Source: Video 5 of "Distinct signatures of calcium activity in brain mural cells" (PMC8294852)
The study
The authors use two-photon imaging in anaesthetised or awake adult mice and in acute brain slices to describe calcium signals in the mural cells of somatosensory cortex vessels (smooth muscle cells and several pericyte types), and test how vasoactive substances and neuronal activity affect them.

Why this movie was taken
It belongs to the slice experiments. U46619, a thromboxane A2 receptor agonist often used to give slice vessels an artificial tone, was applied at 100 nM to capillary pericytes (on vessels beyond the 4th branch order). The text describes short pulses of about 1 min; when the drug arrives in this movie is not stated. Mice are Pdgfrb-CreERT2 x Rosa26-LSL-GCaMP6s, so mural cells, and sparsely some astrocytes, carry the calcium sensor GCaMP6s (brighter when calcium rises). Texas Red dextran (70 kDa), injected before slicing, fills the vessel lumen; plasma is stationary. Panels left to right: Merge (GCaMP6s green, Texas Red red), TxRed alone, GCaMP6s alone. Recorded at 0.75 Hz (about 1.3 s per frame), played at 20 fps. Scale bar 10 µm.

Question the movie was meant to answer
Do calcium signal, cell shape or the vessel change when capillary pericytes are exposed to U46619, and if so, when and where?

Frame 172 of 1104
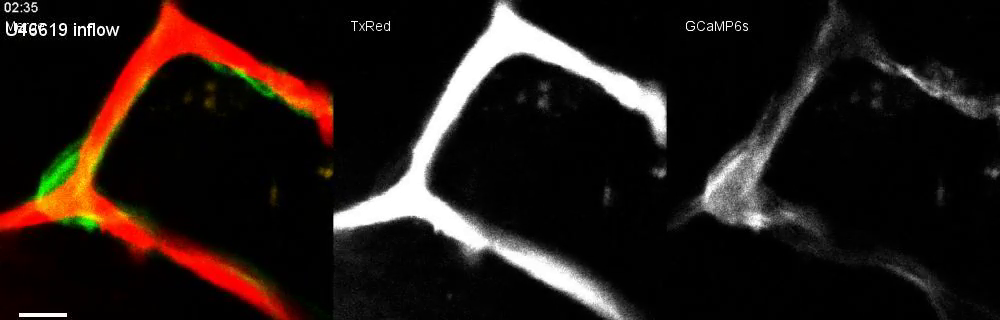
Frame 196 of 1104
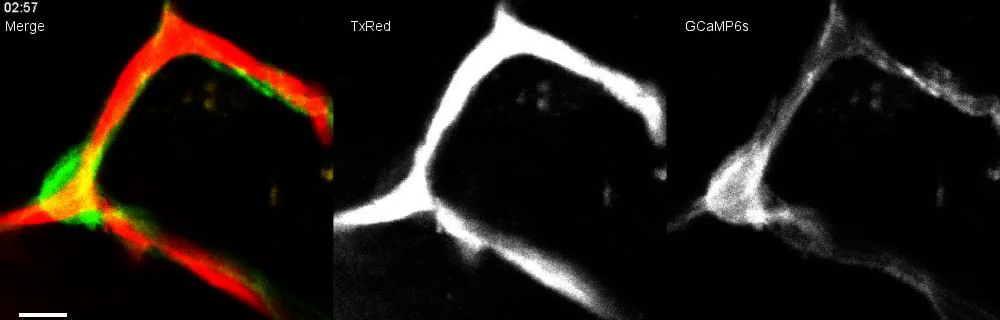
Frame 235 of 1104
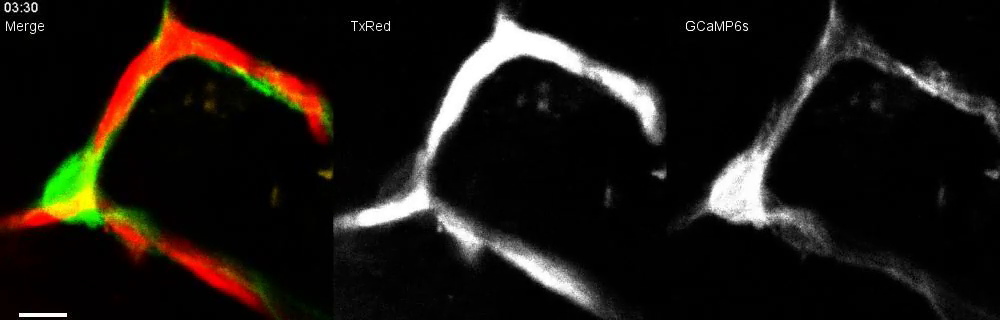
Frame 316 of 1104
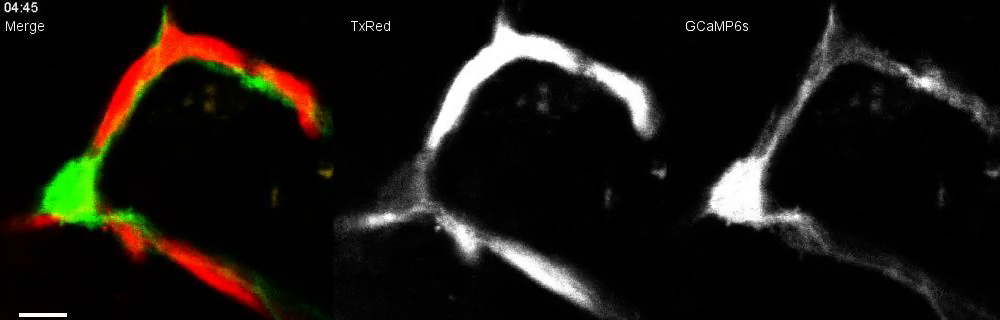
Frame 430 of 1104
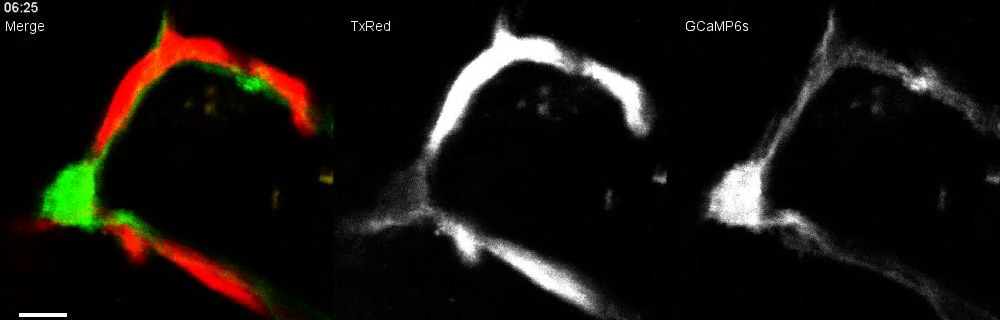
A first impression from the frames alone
Process calcium condenses into a lasting bright knot exactly where the second constriction forms. At 2:35 GCaMP6s is raised along a long stretch of the upper-branch process. From about 4:15 the signal gathers into a short, bright knot beside the notch, while neighbouring stretches fade. The knot stays bright as the plasma gap lengthens and the soma's calcium declines. A process, or a second pericyte, may thus hold its own calcium and contraction domain. Alternatively the process bunches up as it shortens, so more sensor lies in each pixel without more calcium. The match in position between knot and closure is seen; local causation is inference.

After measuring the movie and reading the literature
A pericyte process bunches up beside a pinch
In one recording, a glowing strand of a capillary-wrapping cell gathers into a bright knot 3 to 5 µm beside a second vessel pinch after a constricting drug; bunching of the strand explains part to most of this, and a locally longer calcium rise cannot be excluded.

This rests on one knot in one slice; no other movie of the paper uses U46619, and there is no calcium-insensitive reference or z-stack. Cause is therefore untested.

What is seen. Calcium rises along the whole upper-branch process by frames 163-173. The plasma column starts to narrow around frame 210 and falls to 0.32 of baseline by frame 780. Meanwhile the bright strand becomes a short lumpy knot, narrowing from 9.8 to 5.0 µm between frames 226 and 442, with its signal share doubling from 0.18 to 0.36. Clipping and panel shift do not explain this.

Two details of the first reading fail. From frame 220 the knot lies 3.0-4.8 µm beside the gap minimum, and material nearest the gap dims. Nor does the knot outlast the soma: it loses 37% between frames 380 and 780, while the displayed soma, partly saturated, loses less. The knot also loosens while the gap deepens.

Is it calcium or bunching? I followed the material and forecast the picture that compaction alone would give. From frame 226 to 550 the forecast contrast is 2.38-3.04 over five tracking settings, against 2.54 observed; the core's pixel brightness is roughly flat while its summed signal halves, as in adjacent flanks. Here bunching is sufficient. From frame 190 to 406 it is not: forecast 1.95-2.15, observed 2.70. In that early phase the knot's summed signal grows while flanks change little. Part of the knot keeps nearly all its signal afterwards, although process further away (s20-50) retains as much as the knot overall. Tracking under-recovers compression, and focus or thickness could add to the gap, so a later or longer local calcium rise is neither shown nor excluded. That such calcium holds the vessel shut is not supported.

One cell or two? The upper process and a ring-like bulge flicker together at baseline (r = 0.99) and little with the left limb (0.14), but correlate 0.52 with the visible soma, and a lower process joining that soma is just as independent of the limb (0.01). Undecided.

The source reports calcium rise, ruffling, blebbing and constriction; its figure of what appears to be this junction crops the notch away. Constriction near somata and projection-restricted contraction are published. What remains new is one example of a process bunching beside a distal pinch, and a caution that single-colour GCaMP brightness in a deforming pericyte is not calcium alone.

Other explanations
(a) Local calcium that rises later or lasts longer in the knot, and sustains the closure: about 15%; the calcium part alone about 35%. For: the early excess above compaction, and s70-110 sum 0.93 at frame 550 relative to 190 against 0.42-0.61 in the two adjacent flanks. Against: from frame 226 the whole knot keeps 0.68-0.69, no more than process further from it (s20-50, 0.76-0.77); the knot loosens while the gap deepens; offset 3-5 µm. Causation of closure is untested.
(b) Second pericyte supplies this process: about 50%, compatible with either reading. For: upper process and ring-like bulge form one baseline domain (r 0.99), 0.14 with the left limb. Against: r 0.52 with the visible soma, and a lower process joining that soma is just as independent of the left limb (0.01).
(c) Passive folding from vessel collapse, or change of focal depth, as sole cause: about 20%; not separable here.
(d) Saturation, display or splice artefact: below 5%.

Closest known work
Nearest: PMC8294852 (source, opened): same movie, calcium rise, ruffling/blebbing, constriction. Left as new: only that one process away from the visible soma bunches next to a second pinch. PMC9057602 (passages opened): ET-1 and U46619 constrict cortical capillaries at pericyte somata; ET-1 constriction significant at soma, not at 10 or 20 µm. Differs if the bulge here is not a soma. PMC13345136 (preprint, passages opened): Gq activation constricts only the stimulated projection of retinal ensheathing pericytes; same idea of semi-autonomous projections, but focal stimulation and another cell type. PMC10164186 (passages opened): spatially incoherent transients in mid-capillary pericytes of cortical slices, and U46619 responses. PMC9225307 (passages opened): U46619 raises pericyte calcium globally and locally and narrows isolated capillaries.

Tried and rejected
Knot saturation, panel misregistration and the 568-586 splice as origin: rejected. 'Compaction explains everything': rejected, since the forecast from frame 190 falls short at 406 in all 5 tracking settings. My first figure of 1.35-fold excess retention over flanks: kept only for adjacent flanks, because s20-50 retains as much as the knot from frame 226. Baseline correlation as proof of two cells: rejected. Washout green comparison: abandoned.

